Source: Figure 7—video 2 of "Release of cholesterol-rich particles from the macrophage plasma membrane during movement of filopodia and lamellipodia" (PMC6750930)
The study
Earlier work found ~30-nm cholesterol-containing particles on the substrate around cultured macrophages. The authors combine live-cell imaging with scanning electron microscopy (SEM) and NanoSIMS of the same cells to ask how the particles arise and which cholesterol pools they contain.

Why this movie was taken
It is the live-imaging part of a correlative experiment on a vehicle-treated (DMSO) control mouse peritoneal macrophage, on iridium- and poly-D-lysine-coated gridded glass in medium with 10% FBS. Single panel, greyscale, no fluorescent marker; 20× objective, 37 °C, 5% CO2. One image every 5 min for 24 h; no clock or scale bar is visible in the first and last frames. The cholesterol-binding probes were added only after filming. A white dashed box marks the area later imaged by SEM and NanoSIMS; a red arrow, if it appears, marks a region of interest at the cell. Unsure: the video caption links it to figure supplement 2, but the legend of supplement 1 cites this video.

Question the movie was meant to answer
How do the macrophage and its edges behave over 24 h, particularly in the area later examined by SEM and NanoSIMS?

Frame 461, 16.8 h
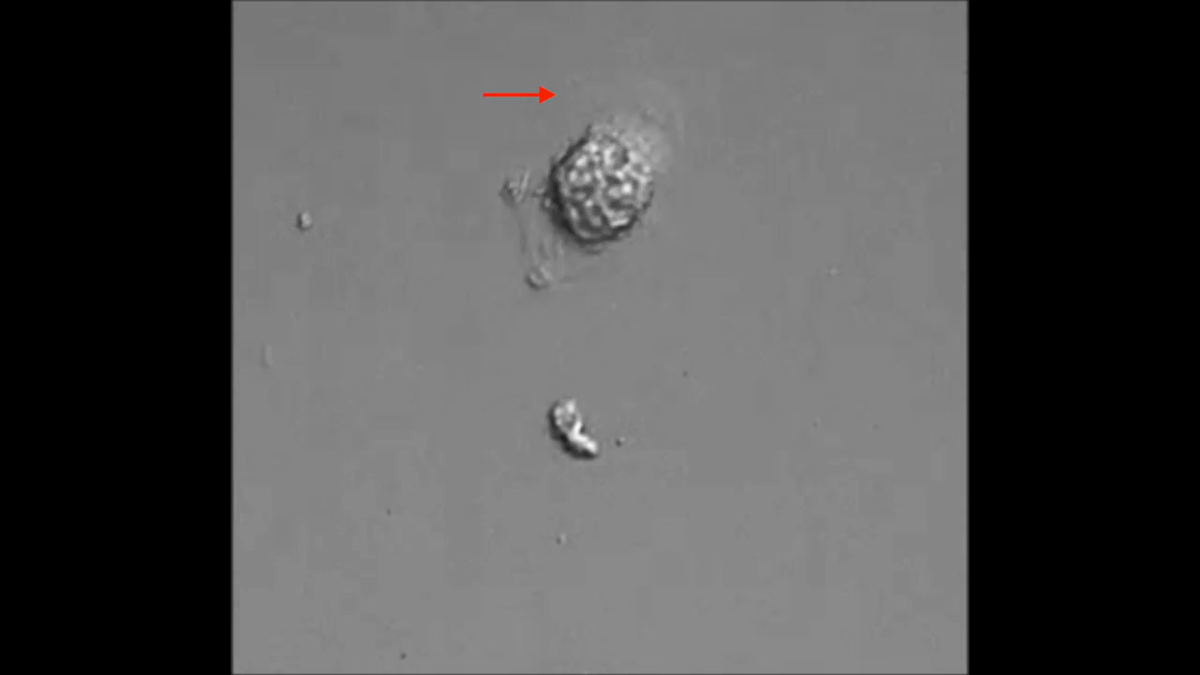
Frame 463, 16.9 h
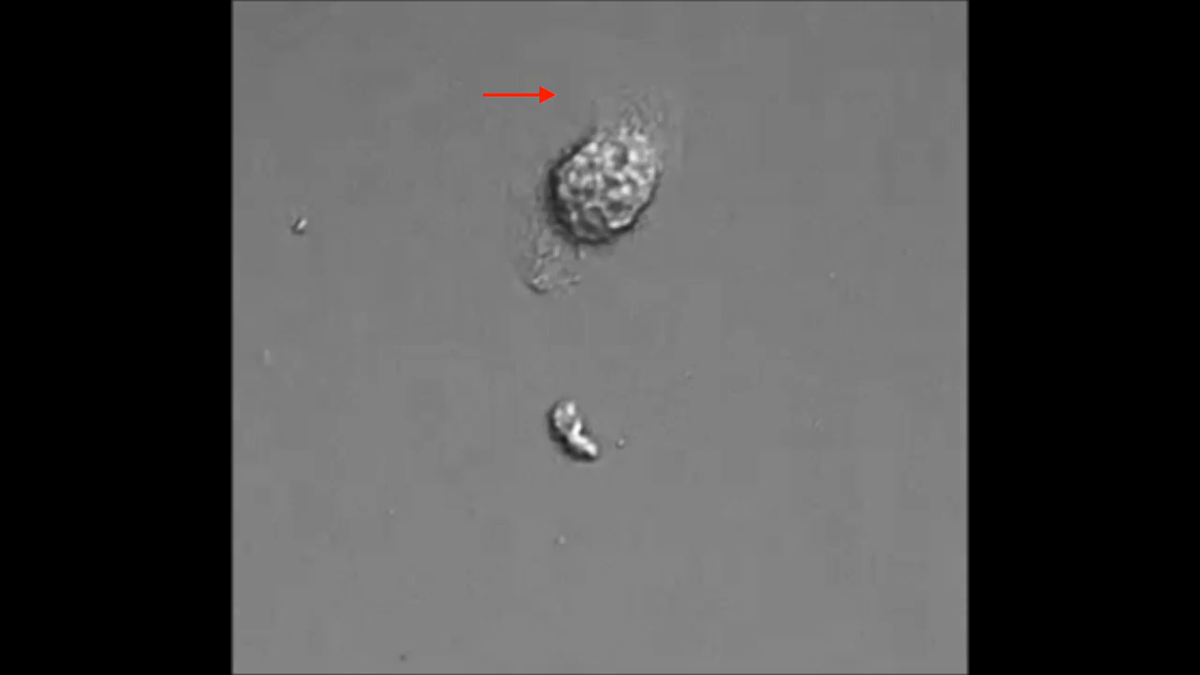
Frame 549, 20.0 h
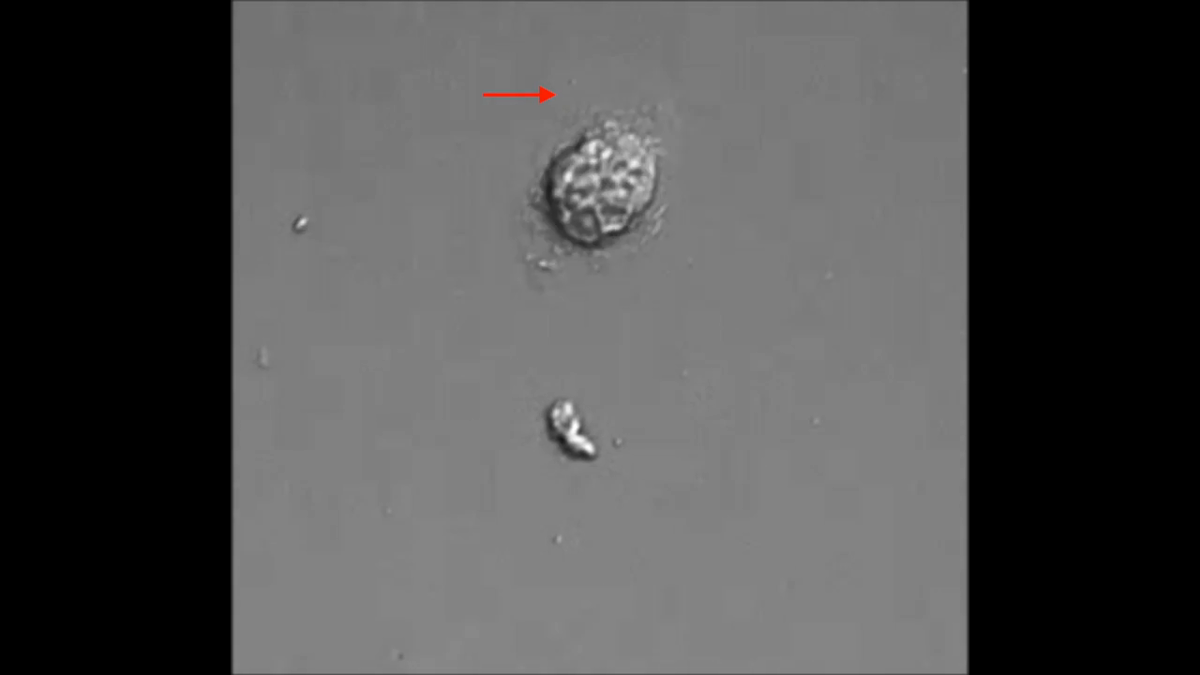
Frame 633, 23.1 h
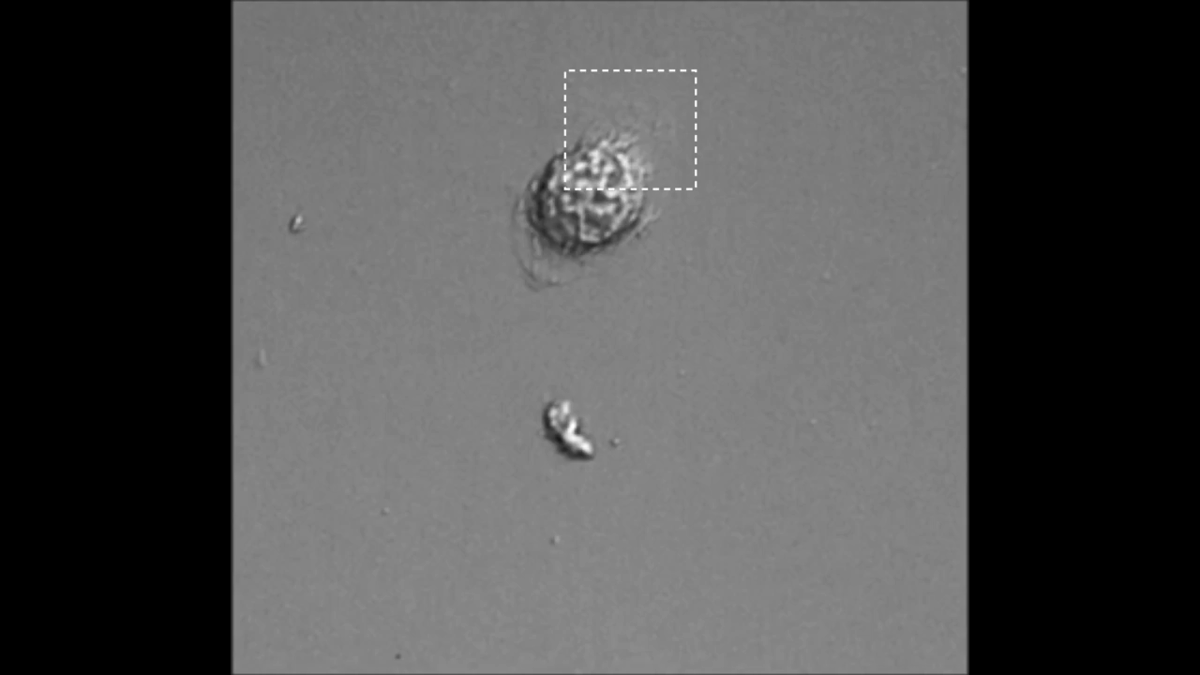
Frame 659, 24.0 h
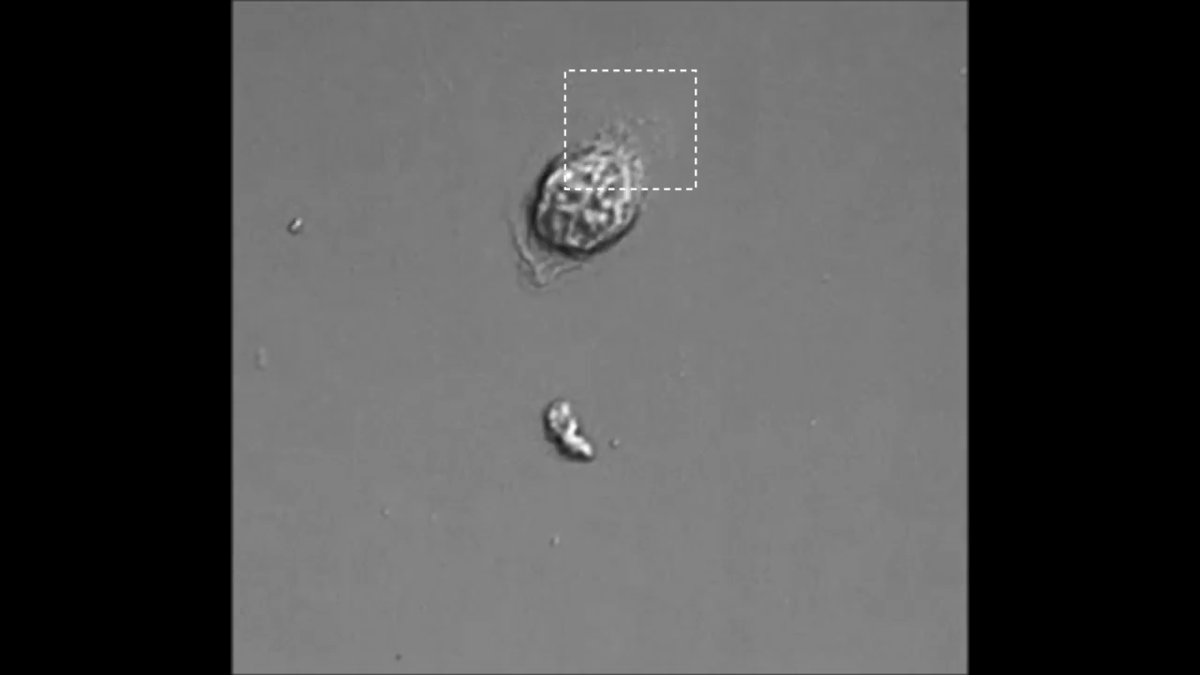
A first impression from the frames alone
A nearly stationary macrophage retracts one end late and moves its body toward the lamella that keeps its corner. Seen: for most of the day the opposite lamella folds and flattens inside a nearly constant faint border. From about 18-20 h that border is lost and visible membrane shortens. From about 22 h the thick body moves away from that end, while the refractile body hardly shifts over those last hours, so stage drift does not explain it. The outer corner of the other lamella stays close to its old position, so the body closes on a fixed corner. Inference: this resembles the first step of symmetry breaking into migration, with loss of rear adhesion followed by contraction, rather than another ruffling cycle. It also means the boxed substrate was covered for most of the day and vacated only shortly before the SEM sample was made, which sets an approximate age for anything left there.

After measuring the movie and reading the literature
Macrophage pulls back one end, uncovering its lawn
One macrophage that stayed almost in place for about 21 hours quieted and drew back the membrane at one end and slid about 2–3 µm toward its other, still active end, leaving bare part of the ground where electron microscopy then shows a lawn of cell-derived particles.

What could not be tested comes first: there is no adhesion or myosin marker, no film past 24 h, and no full-resolution SEM for counting particles. Cause, mechanism and whether the cell went on to migrate are therefore open, and everything measured in full comes from one cell and one event.

The event itself is real. With specks used to remove drift and the white box masked because it faked a jump, the thick body stays near one place until about 21 h and then moves about 16 pixels, roughly 2–3 µm, toward the far corner. The fitted start is 21.1 h, interval 19.0–22.4 h. The corner holds from 21 h, though its reading had dipped at about 19–20.5 h and recovered.

The first reader's timing needs correcting. The opposite border is still present at 20–21.5 h and bends inward over about 20–22 h. What fades earlier is folding activity there, slowly from about 12 h and nearly to empty-ground level by the end, while the other lamella stays lively. That difference between poles rules out a focus change. Against a special event, the body had moved as much as 12 pixels in two hours earlier in the day; only its final position is exceptional.

The paper's SEM and NanoSIMS of this same cell show a dome-shaped particle lawn beyond the boxed edge. Registered by hand, the film gives a split answer about its age. On the right, folding membrane lay within 6–12 pixels of the lawn edge until 20 h and was gone after 22 h. At the top, the outer 12 pixels showed no membrane above empty ground after the first hour. So part of the lawn was exposed late, and part may be older than almost the whole film; poor contrast or registration at the top is not excluded. Exposure is in any case not deposition.

Among five other films viewed, a late shift away from the boxed end was measured in one; a second cell crawls away steadily. One cell with a lawn shows no such shift, so body displacement is not needed for a lawn. An inhibitor film shows none by eye, and a control cell that starts to crawl appears front-led.

The authors already place lawns at the lagging pole and where lamellae extend and retract, and rear-first movement is known in Dictyostelium. What remains new is a time course for one cell.

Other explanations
1. A longer wander or ruffling cycle that would reverse: about 40% as to later fate. For: earlier two-hour changes of similar size, single event, film ends. Against: final position outside the earlier range; boxed pole quieter than ever before.
2. Drift, focus or display: under 3%. Against: speck correction, lively far lamella, SEM edge withdrawn. The box artefact was real but removed.
3. Late damage or rounding: about 10%. For: one late event after long imaging. Against: body area 13,200–13,700 px after 20 h; other lamella still ruffles.
4. Whole lawn laid in the last 2–3 h: about 10%. Against: its top margin lies outside visible membrane since the first hour. For: hand registration or weak DIC contrast at the top could hide thin membrane.

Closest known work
Nearest opened: PMC6750930 (source, passages and figures): same cell, lawn at the lagging pole. Left as new: only the time course for this one cell.
PMC5863766 (opened in passages): Dictyostelium cells break symmetry by rear retraction first in a repellent, driven by myosin II. Same: withdrawal at one end without earlier front advance. Differs: cue-driven, within seconds, markers, front protrusion follows; none of these here.
Lead only, not opened: Yam et al. 2007, title in that paper's reference list, on spontaneous rear symmetry breaking; not found in a check. PMC11081009: abstract only, material left by retracting protrusions.

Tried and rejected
Raw centroid: jumped about 10 px with the white box. Red box as SEM registration: video and figure boxes differ in shape. Threshold rim radius: noisy after 22 h. Brightness of the vacated strip: unchanged in its outermost part, could be halo or lawn, so not used as evidence. First centroid run on Figure 1—video 2 had a possible box bias; repeated with the box masked throughout and the shift stood. 'Border lost at 18–20 h' and 'boxed ground covered most of the day' as general statements: rejected.

